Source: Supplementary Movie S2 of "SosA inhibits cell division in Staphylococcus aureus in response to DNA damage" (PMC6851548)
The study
SosA lies next to lexA and is switched on by the SOS response to DNA damage. It encodes a small predicted membrane protein. The authors delete, overproduce and truncate SosA and examine growth, cell size and division of this spherical bacterium.

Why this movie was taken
To see what producing SosA alone does, without any DNA-damaging agent. Strain JE2 carries either the control plasmid pRAB12-lacZ (top row) or pRAB12-sosA (bottom row), in which an anhydrotetracycline-inducible promoter drives the gene. Left panels: no inducer. Right panels, labelled ATC/ATc: inducer in the pad (200 ng/ml). Phase contrast, no fluorescent marker; cells appear dark on grey. Cells sit on TSB-acrylamide pads at 37 °C, 100x objective, one image every 4 min; the printed clock (h:min) runs from 00:00 to 05:56. The scale bar is unlabelled in the frames; the matching figure gives 2 µm.

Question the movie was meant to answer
Does inducing sosA change cell size, cell number or division over time, compared with uninduced cells and with the control plasmid with and without inducer?

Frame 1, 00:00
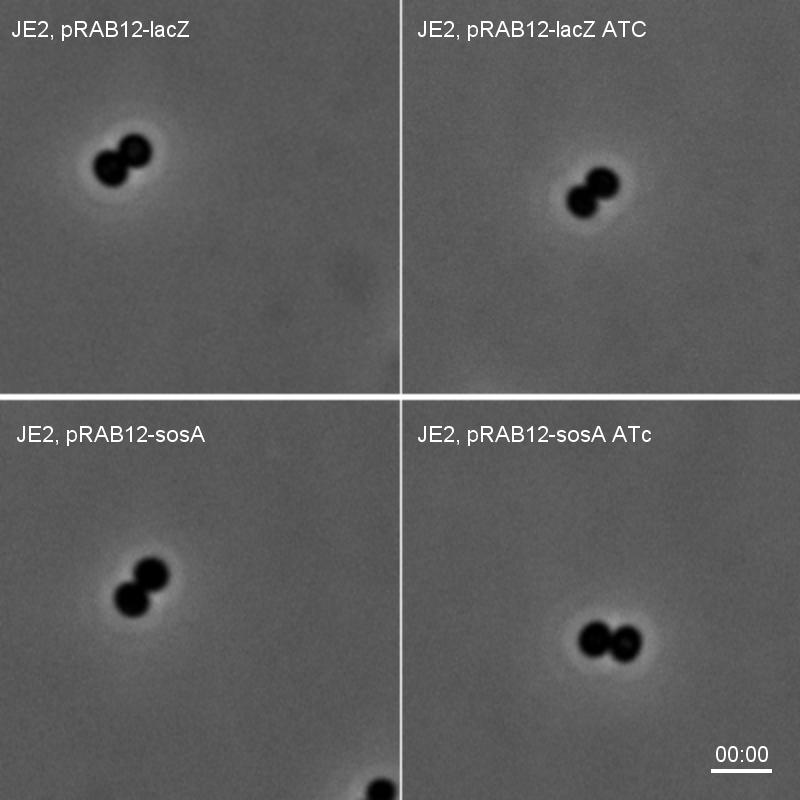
Staphylococcus aureus grows as a near-spherical coccus that divides by building a cross-wall through its middle. From other work, FtsZ marks the division site, the divisome recruits enzymes that make septal peptidoglycan, and hydrolases then split the finished septum so that the daughters pop apart in milliseconds, often staying attached. Successive division planes are roughly perpendicular, which gives clusters rather than chains. During DNA damage, cleavage of the repressor LexA releases the SOS genes, sosA among them, and bacteria commonly delay division while they repair. Here the inducible promoter bypasses damage and LexA, so the cells make SosA with presumably intact chromosomes; the lacZ plasmid controls for inducer and for expressing an unrelated protein. If SosA acts on division, mass should keep increasing while cell number lags; if it simply poisons growth, both should stall.

All four populations now start from an equivalent state: each founder is a pair of attached, round cocci, each about 1.1 µm across, probably sisters from a recent division. The induced sosA pair is no larger than the others, so any SosA already made has had no visible effect. Phase contrast does not resolve whether septa are already forming inside these cells.

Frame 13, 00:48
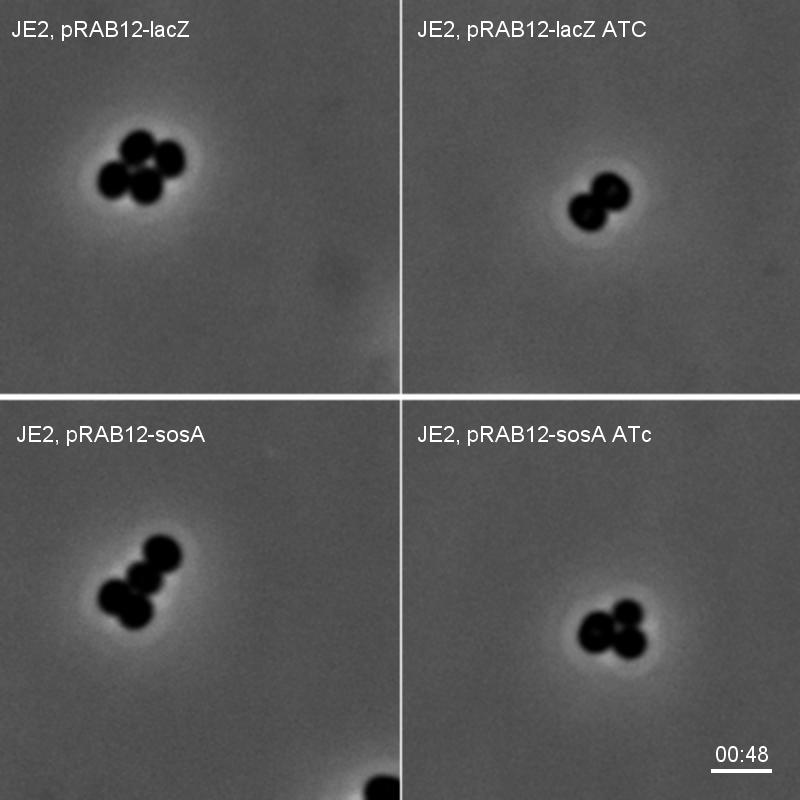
All four populations are growing, but their founders reach division at different points in the cell cycle, so SosA has no distinguishable effect yet. Uninduced lacZ cells divide first: one founder has split by 00:16 and the other by 00:24, giving four cocci. Both uninduced sosA founders split later, between about 00:32 and 00:48. The induced lacZ founders have only enlarged, to about 1.3 µm, so delay in an individual pair cannot be read as a SosA effect.

In the induced sosA pair, one founder separated into two small daughters by 00:16, roughly perpendicular to the original pair axis, as expected for alternating division planes. That cell probably already had a septum well advanced before much SosA accumulated. Its sister has swollen to about 1.3–1.4 µm without separating, but that is close to the undivided induced lacZ cells. The informative test is whether the sister and the new daughters, now exposed to inducer for longer, can complete their next division.

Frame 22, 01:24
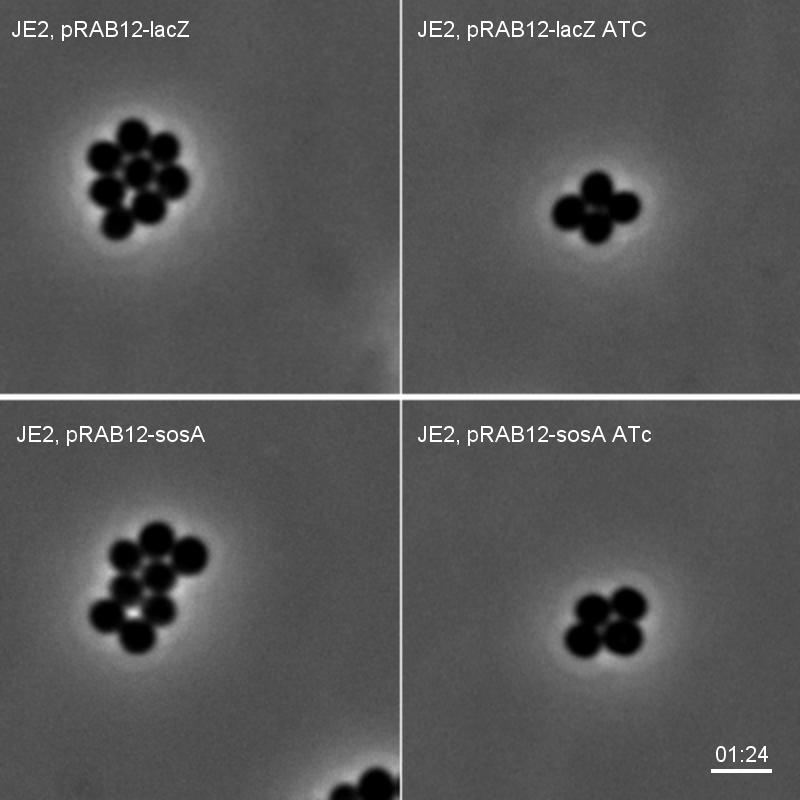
The first hint of a division delay under SosA is appearing, while growth continues. The swollen founder in the induced sosA group did separate, between 01:04 and 01:12, so SosA has not imposed an immediate block; its septum was perhaps already well advanced. The two daughters born by 00:16, however, have enlarged from about 1.0–1.1 to 1.2–1.3 µm and remain unseparated after nearly 70 minutes.

Control cells completed the same step sooner. Uninduced lacZ daughters born by 00:16–00:24 divided mostly between 00:56 and 01:20, and uninduced sosA daughters divided between 01:04 and 01:20, so both groups went from four to eight cells.

Equal counts of four in the two induced groups are misleading: the lacZ founders divided only at about 01:04–01:12, so their daughters are young. With two cells this is suggestive, and phase contrast cannot tell failed septum assembly from a completed septum that has not split.

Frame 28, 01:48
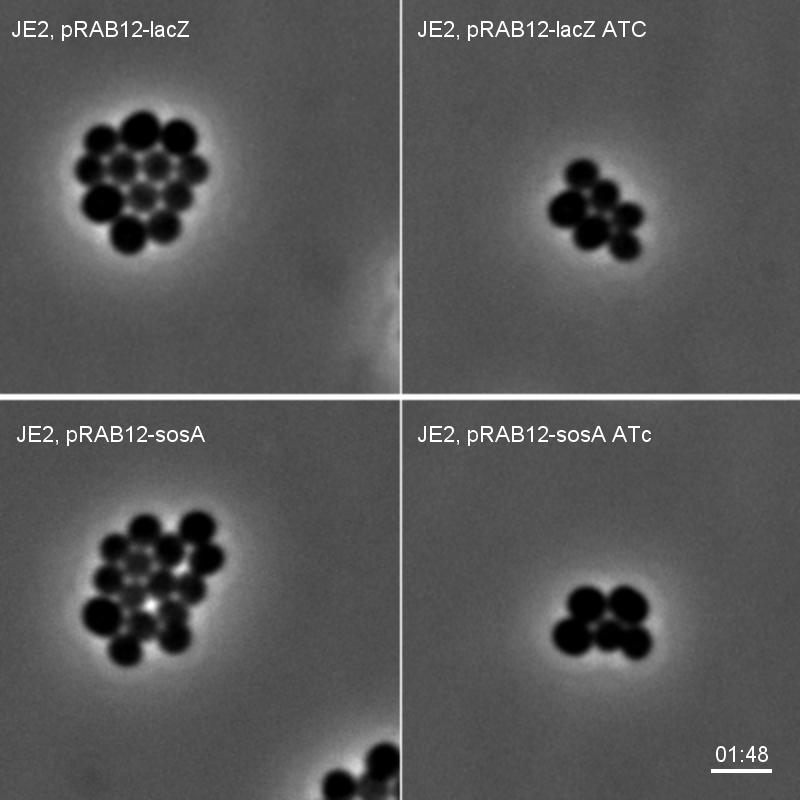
SosA-producing cells are now falling behind in division while still enlarging, so SosA looks more like a brake on division than a general poison. The induced sosA group goes only from four cells to five: one cell, probably a daughter born by 00:16, separates between 01:40 and 01:44, roughly 90 minutes after its birth. The three undivided cells have reached about 1.3–1.4 µm. Division is therefore slowed but not yet fully blocked.

Induced lacZ is the better comparison, because its daughters were also born at about 01:04–01:12. Two of those four divide between 01:36 and 01:40, making six cells, whereas neither sosA daughter of similar age has clearly separated. Inducer alone is thus an unlikely cause. Without inducer, lacZ cells go from 8 to 12 and sosA cells from 8 to about 15, so carrying the uninduced sosA plasmid does not slow division.

SosA may hinder septum completion or the final splitting; outlines alone cannot distinguish these, and the cell numbers are still small.

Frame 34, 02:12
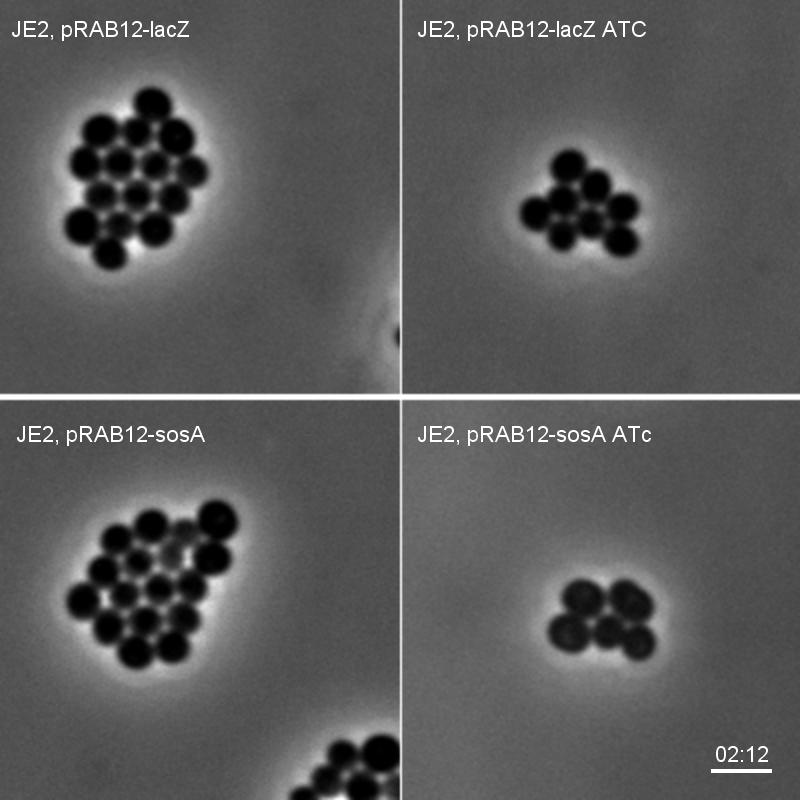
SosA-producing cells now stall in cell number, which strengthens the case that the protein interferes with division. The induced group stays at five throughout. Three cells remain large and unseparated, roughly 1.4 µm across, and one has become distinctly oval, about 1.5 by 1.3 µm, so growth seems to continue slowly. Of these, the older cell born by 00:16 has gone almost two hours without separating. The paler cells at 02:12 probably reflect a focus change rather than lysis, since all five keep intact outlines.

The matched comparison is now clearer: all four induced lacZ daughters born at 01:04–01:12 have divided by 01:52, giving eight cells, whereas neither similarly aged sosA cell has separated after an hour or more. Without inducer, lacZ cells rise from 12 to 15 and sosA cells from 15 to about 17.

The oval cell may be preparing to divide along its long axis, or may hold a septum it cannot split; its outline fits either explanation.

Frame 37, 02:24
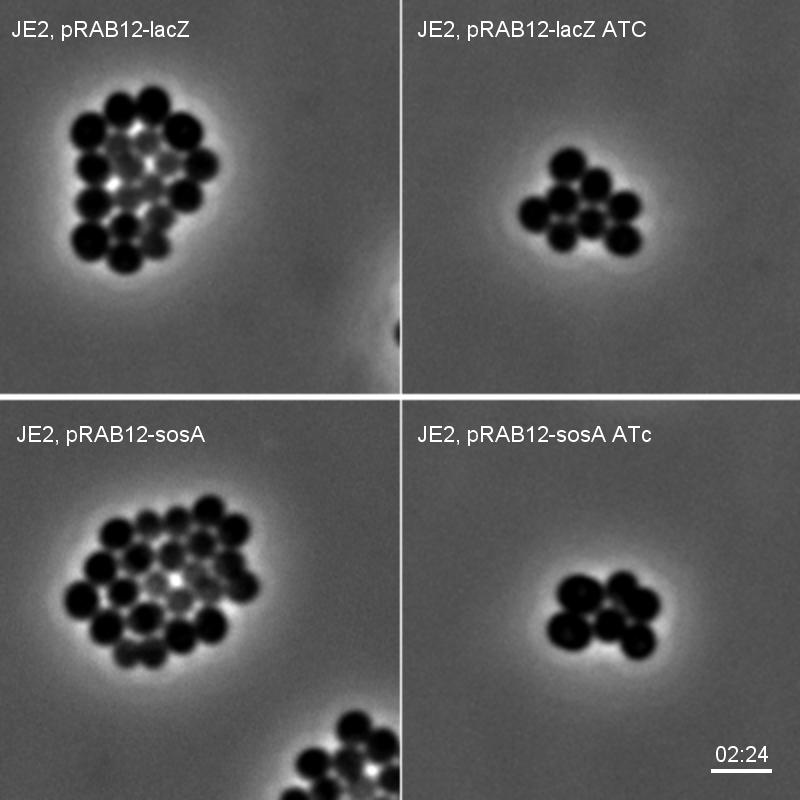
SosA slows division without abolishing it: the oval cell from the induced sosA group separates by 02:16, its cleft crossing the long axis, so the group rises from five to six. If this is the daughter born by 00:16, as its position suggests, it took about two hours, so the oval shape was probably a late division stage; a delay in building the septum or in splitting it would fit equally well.

The two larger cells, probably siblings born at 01:04–01:12, remain unseparated and are now themselves oval, about 1.5 by 1.3–1.4 µm. Continued enlargement argues against general growth arrest. All cells regain contrast by 02:16, supporting defocus rather than lysis at 02:12.

Induced lacZ stays at eight, but those cells are only 30–50 minutes old and still small, so their pause is not an equivalent delay. Without inducer, lacZ rises from 15 to about 19 and sosA from 17 to about 23, several divisions yielding small, paler, probably thinner daughters.

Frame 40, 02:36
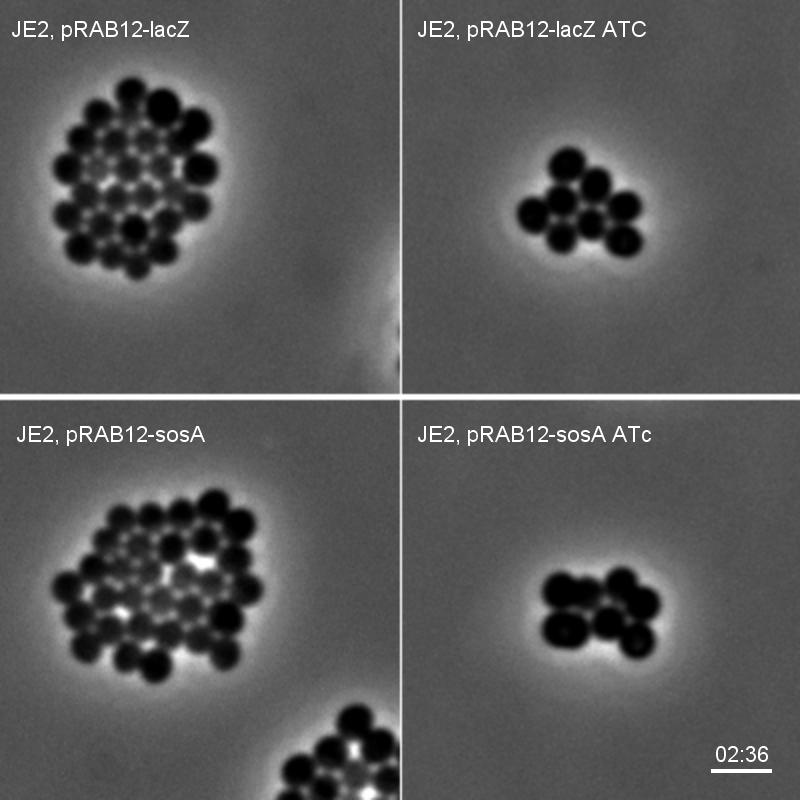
SosA is lengthening the division cycle rather than stopping it. In the induced sosA group, one of the two large oval cells separates between 02:32 and 02:36, raising the count from six to seven. If it was born at 01:04–01:12, it took about 85–90 minutes, whereas the similarly aged induced lacZ cells needed roughly 30–45. Its daughters look unequal, one broad and dark, the other smaller and paler; that could mean an off-centre septum, but a daughter that has tilted or shifted in focus would look the same. The other oval cell has lengthened to about 1.6 by 1.2 µm without a clear cleft, so it is probably nearing division.

Uninduced cells keep multiplying: lacZ rises from about 19 to 27 and sosA from about 23 to 31, much of the latter between 02:28 and 02:32.

Induced lacZ remains at eight, however, with cells now about 45–60 minutes old and only modestly larger. This pause outlasts their previous cycle, so inducer or lacZ expression may also slow cells somewhat, weakening the contrast with SosA.

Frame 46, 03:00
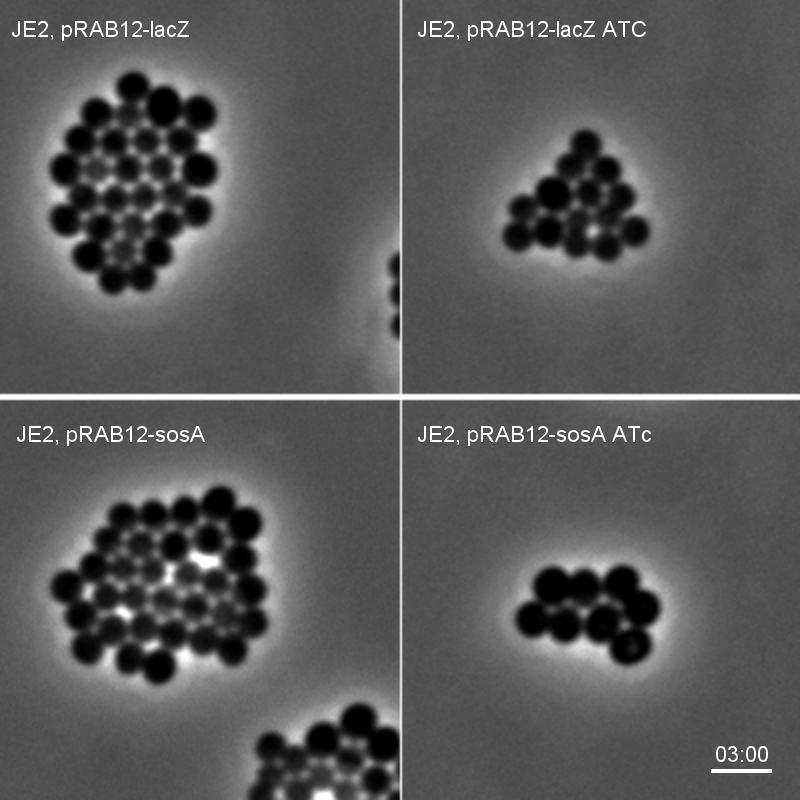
Growth and division now slow even without inducer. Uninduced lacZ goes only from about 27 to 28 cells and uninduced sosA from about 31 to 32, with little visible enlargement. Many of these cells are young, but weak expansion as well suggests a shared limit, perhaps oxygen or nutrients. The earlier slow cycle in induced lacZ therefore need not come from inducer or lacZ expression.

Induced lacZ ends its pause, dividing from 8 to 11 cells by 02:52 and to 14 by 03:00. These cells took about 60–80 minutes, so the control cycle has lengthened too.

In the induced sosA group, the remaining long oval cell separates by 02:40, about 90 minutes after its probable birth, making eight. No more separate by 03:00, though several reach about 1.3–1.4 µm. The pair born at 01:40–01:44 is now 76–80 minutes old, only at the control's upper end. The division lag persists, but SosA's share of it is harder to isolate.

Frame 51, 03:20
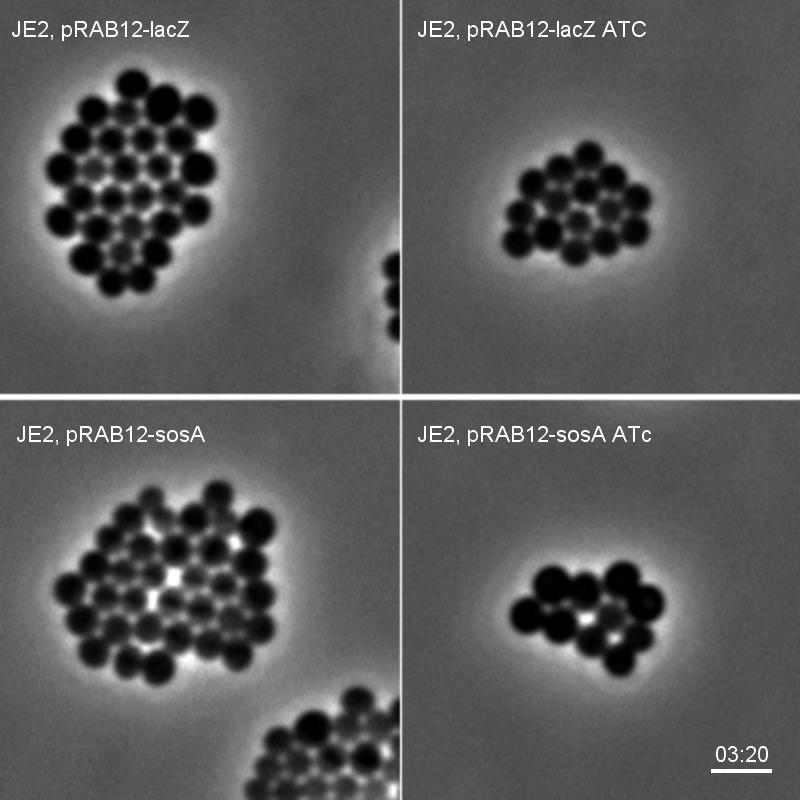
The slowdown now dominates in the uninduced groups, while SosA-producing cells still grow and divide slowly. Uninduced lacZ stays at 28 cells with barely any enlargement, and uninduced sosA goes only from 32 to 34. Crowded interior cells and freer peripheral cells both stall, so a shared limit such as oxygen is more likely than physical confinement, though this movie does not measure it. The largest uninduced lacZ cells, about 1.3 µm, also remain unseparated, so large size alone is no longer specific to SosA.

Induced lacZ goes from 14 to 15 when its largest cell separates by about 03:12. The induced sosA group goes from eight to ten: two adjacent large cells separate by about 03:08–03:12, yielding smaller daughters of roughly 1.0–1.1 µm. SosA therefore still permits both septation and splitting after three hours. Its lower count mainly reflects the earlier lag, since over these 20 minutes it divided no less often than the controls; three or four siblings remain enlarged at about 1.3–1.4 µm.

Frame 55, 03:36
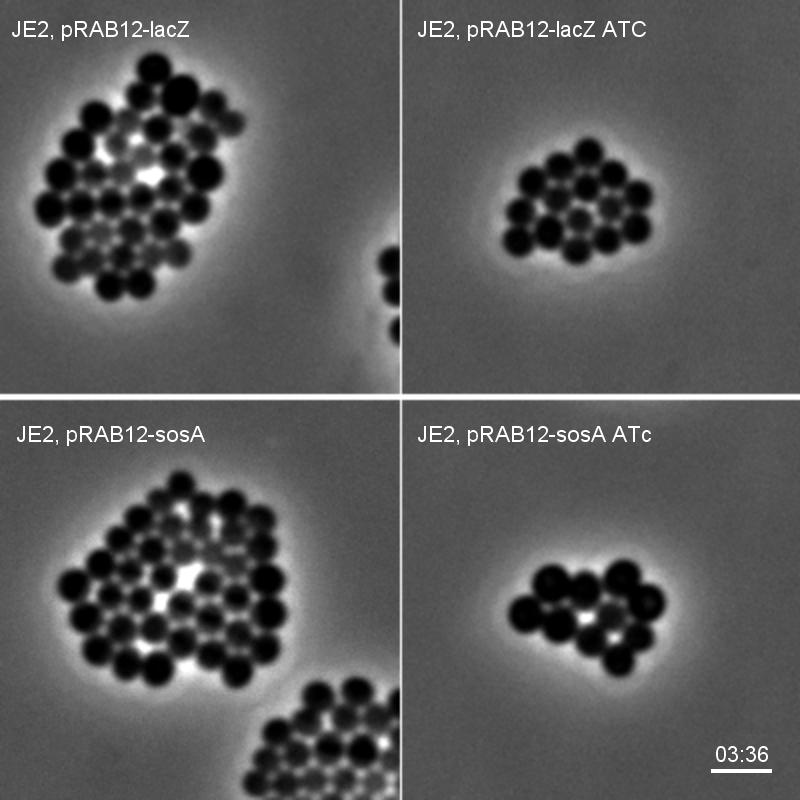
Cells without inducer are dividing again, while both induced groups hold still, so inducer itself may be contributing to the induced slowdown. Uninduced lacZ rises from 28 to about 34, with most separations after 03:28, and uninduced sosA rises from 34 to about 38, mostly by 03:32. The separating daughters push neighbours apart and open gaps in both clusters. This weakens my earlier suggestion of a lasting oxygen or nutrient limit; much of that stall was probably a pause between loosely synchronous rounds.

Induced lacZ stays at 15 small cells, about 1.1 µm across, with almost no enlargement. Most are only 35–45 minutes old, so youth could explain their lack of division but less easily their lack of growth. Anhydrotetracycline toxicity or the burden of expression is possible.

The induced sosA group stays at ten and hardly enlarges either. Its cells nevertheless remain larger, several near 1.3–1.4 µm, and that size difference is now better evidence for SosA than cell number over this interval.

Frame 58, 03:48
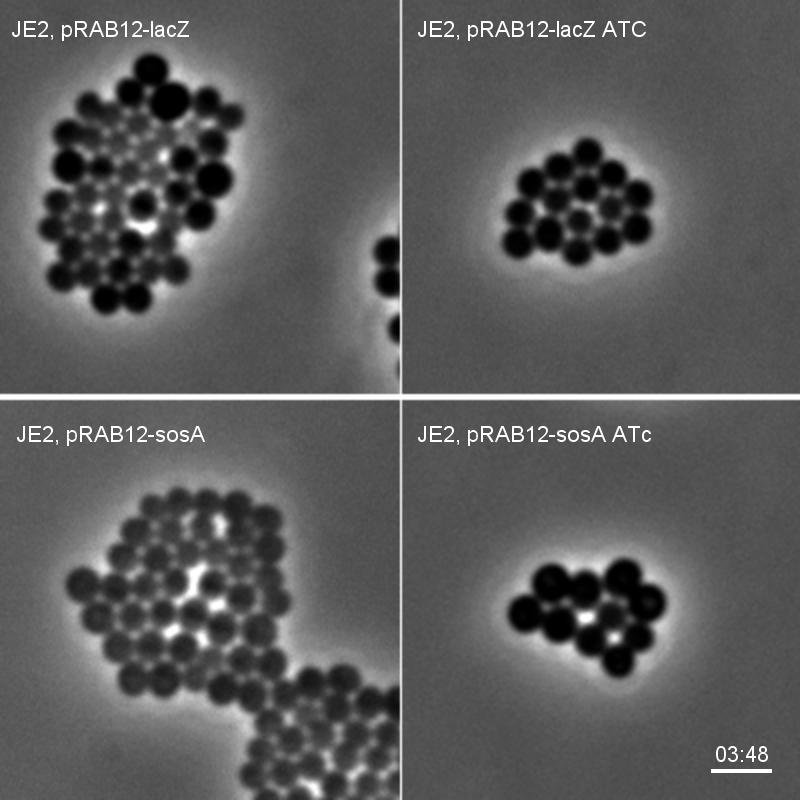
Without inducer, cells are still completing a division round, while growth and division have almost stopped in both induced groups. Uninduced lacZ rises from about 34 to 43 cells, most separating between 03:44 and 03:48 into small, paler daughters that fill gaps in the cluster; two cells near 1.3 µm remain unseparated. Uninduced sosA rises from 38 to about 41, and its newest daughters press against a neighbouring microcolony. The paling of that whole group at 03:48 is probably defocus, since every outline stays intact.

Induced lacZ holds at 15 cells and induced sosA at ten, neither visibly enlarging or rearranging. SosA cannot explain a stall that lacZ cells share; the inducer, expression burden or a local condition of those pads is likelier, and the movie cannot separate these. The larger SosA-producing cells, several still about 1.3 µm against 1.1 µm in induced lacZ, therefore preserve the earlier division lag rather than revealing a new one.

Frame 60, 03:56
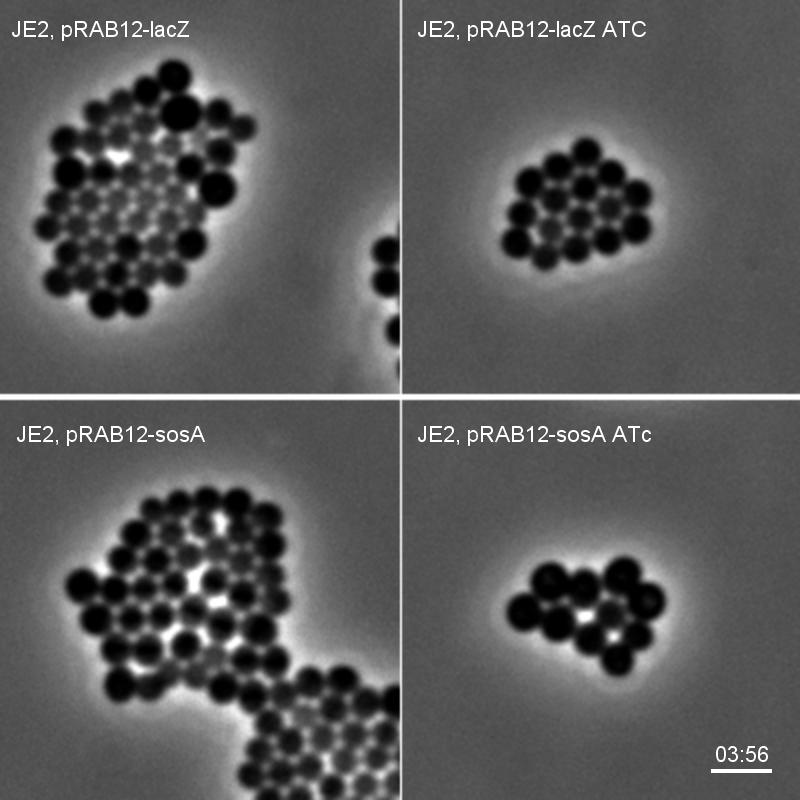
One induced lacZ cell divides while SosA-producing cells remain static. A lower-edge induced lacZ cell, slightly larger than its neighbours at 03:48, splits by 03:52 into two small daughters, taking that group from 15 to 16. That cell was born at about 01:52, so this control cycle lasted about two hours, as long as the slowest SosA cycle so far to end in division. Slow division is therefore not unique to SosA under these inducer conditions, and the rest of the induced lacZ group stays unchanged. The induced sosA group stays at ten with no visible enlargement, about 45 minutes after its last separation, and its larger cells hold at roughly 1.3 µm. One control division cannot by itself make this pause specific to SosA.

Without inducer, divisions trickle on as the round tails off. Uninduced lacZ reaches about 45 cells, its new, paler daughters closing an interior gap while neighbours shift; two large cells still have not separated. Uninduced sosA gains about one cell at its edge, and its contrast recovers by 03:52, confirming that the earlier paling was defocus.

